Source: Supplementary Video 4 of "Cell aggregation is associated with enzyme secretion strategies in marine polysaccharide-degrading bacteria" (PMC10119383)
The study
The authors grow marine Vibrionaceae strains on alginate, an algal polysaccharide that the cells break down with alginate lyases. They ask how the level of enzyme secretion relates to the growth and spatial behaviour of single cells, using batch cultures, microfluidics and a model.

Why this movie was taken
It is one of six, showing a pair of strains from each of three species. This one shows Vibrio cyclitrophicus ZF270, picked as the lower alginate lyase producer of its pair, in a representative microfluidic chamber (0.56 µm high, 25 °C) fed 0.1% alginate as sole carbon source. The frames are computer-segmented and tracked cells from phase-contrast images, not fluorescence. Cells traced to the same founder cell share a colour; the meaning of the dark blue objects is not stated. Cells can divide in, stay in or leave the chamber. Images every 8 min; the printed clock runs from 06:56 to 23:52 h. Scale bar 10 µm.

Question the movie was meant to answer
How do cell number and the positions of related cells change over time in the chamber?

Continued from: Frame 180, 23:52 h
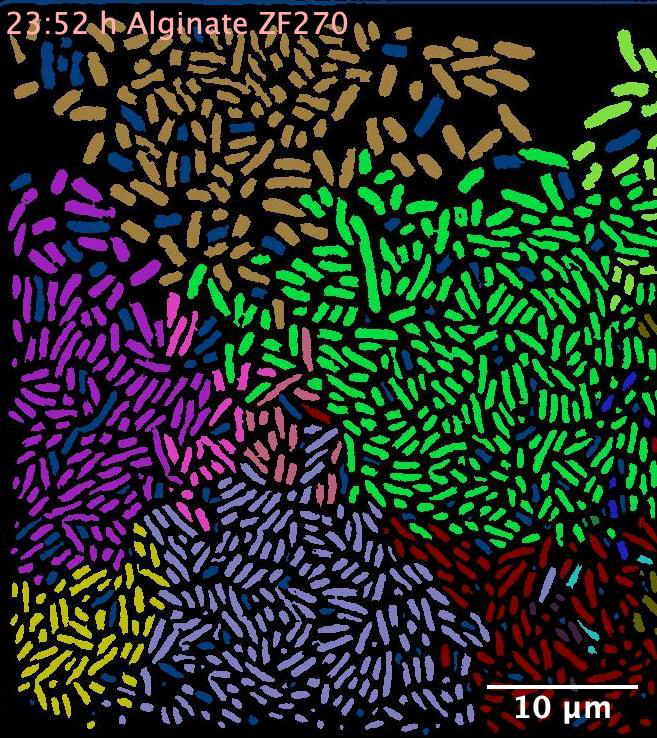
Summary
V. cyclitrophicus ZF270 grows here on alginate alone. In related vibrios, lyases cut the polymer into oligomers that producers and neighbours can import. One cell at 00:00 became a group of about ten relatives by 06:56, beside a pair, a newly arrived single cell and a few other rods. By 11:20 the pair's lineage had reached about 27 cells, a net doubling of 70 to 90 min, and daughters mostly stayed within micrometres of kin. By 15:20 the largest clone had nearly 100 cells, and neighbouring clones met with little mixing.

From about 16:30, cells at open margins also shifted, separated and settled beyond the rims, while unassigned rods arrived or passed through, most abruptly at 18:56. Growth slowed: a lone cell before 15:00 divided after about 85 min, whereas four relatives beside the upper clone took about 2.1 to 2.9 h after 18:32. Net doubling of all outlined cells stretched from about 2 h before 11:20 to nearly 7 h by 22:00, and longer still at the end. By 23:52 roughly 900 cells nearly filled the view as adjoining clonal patches. Oligomer sharing was never measured, so it remains one possible reason for growing together.

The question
The movie answers this largely. Cell number clearly rises from about twenty to roughly 900, ever more slowly. Related cells mostly remain together: among labelled cells, about 86% of nearest neighbours share a label at 15:20 and 80% at 23:52, against 24% and 17% expected by chance. Kin also spread locally, seen around the upper clone at 19:52 and at the rim of the largest lineage, but many stay near their lineage. The outlying group above the largest clone is not good evidence for kin dispersal, because it came from the edge of the view and acquired the clone's label at 11:20 in a tracking error.

Exact division, arrival and departure rates are unclear because tracks break, labels change and unassigned rods lie inside clones. In the matching movie of the higher producer 1F111, only 63% and 55% of labelled neighbours match at these times and about a third of cells are unassigned. That fits stronger kin retention in the lower producer, but it compares one chamber each, with different founders and tracking. In V. splendidus, too, a weaker lyase secretor formed denser aggregates and grew cooperatively (PMC6792450).

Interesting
1. The lower clones' territories stop growing at about 18:56, while clones with open rims keep advancing to 23:52. Interior growth may stall from oligomer or oxygen shortage, or crowding may balance it with cell loss. For ZF270 in other chambers, growth rose with density and then fell at high density (PMC11493405). The pattern is clear, the cause uncertain. Pulse-labelling new cell wall, then adding oligomers or changing flow, would test it.

2. Margin cells reposition within minutes, yet packed borders stay sharp. Motility may be switched on only at open edges, or neighbours may simply block movement. Alginate breakdown products make ZF270 more motile and prompt it to disperse (PMC11493405), so local oligomer build-up could be a trigger. I am fairly sure of the movement, less sure that it is swimming. Flagellar mutants, a flagellin-promoter reporter and faster imaging would separate these from drift.

3. Loosely spaced cells are longer than packed ones (median about 2.1 against 1.3 µm), and one rod at the largest lineage's rim grows from 3.7 µm at 19:20 to about 6.8 µm at 23:52 without dividing. Better-fed cells may grow larger, or division may lag growth. Confidence is low for the general trend, because segmentation can trim or cut crowded cells, but good for the long rod, whose outline is continuous for over four hours. Membrane staining with an FtsZ reporter would show true lengths and division sites.

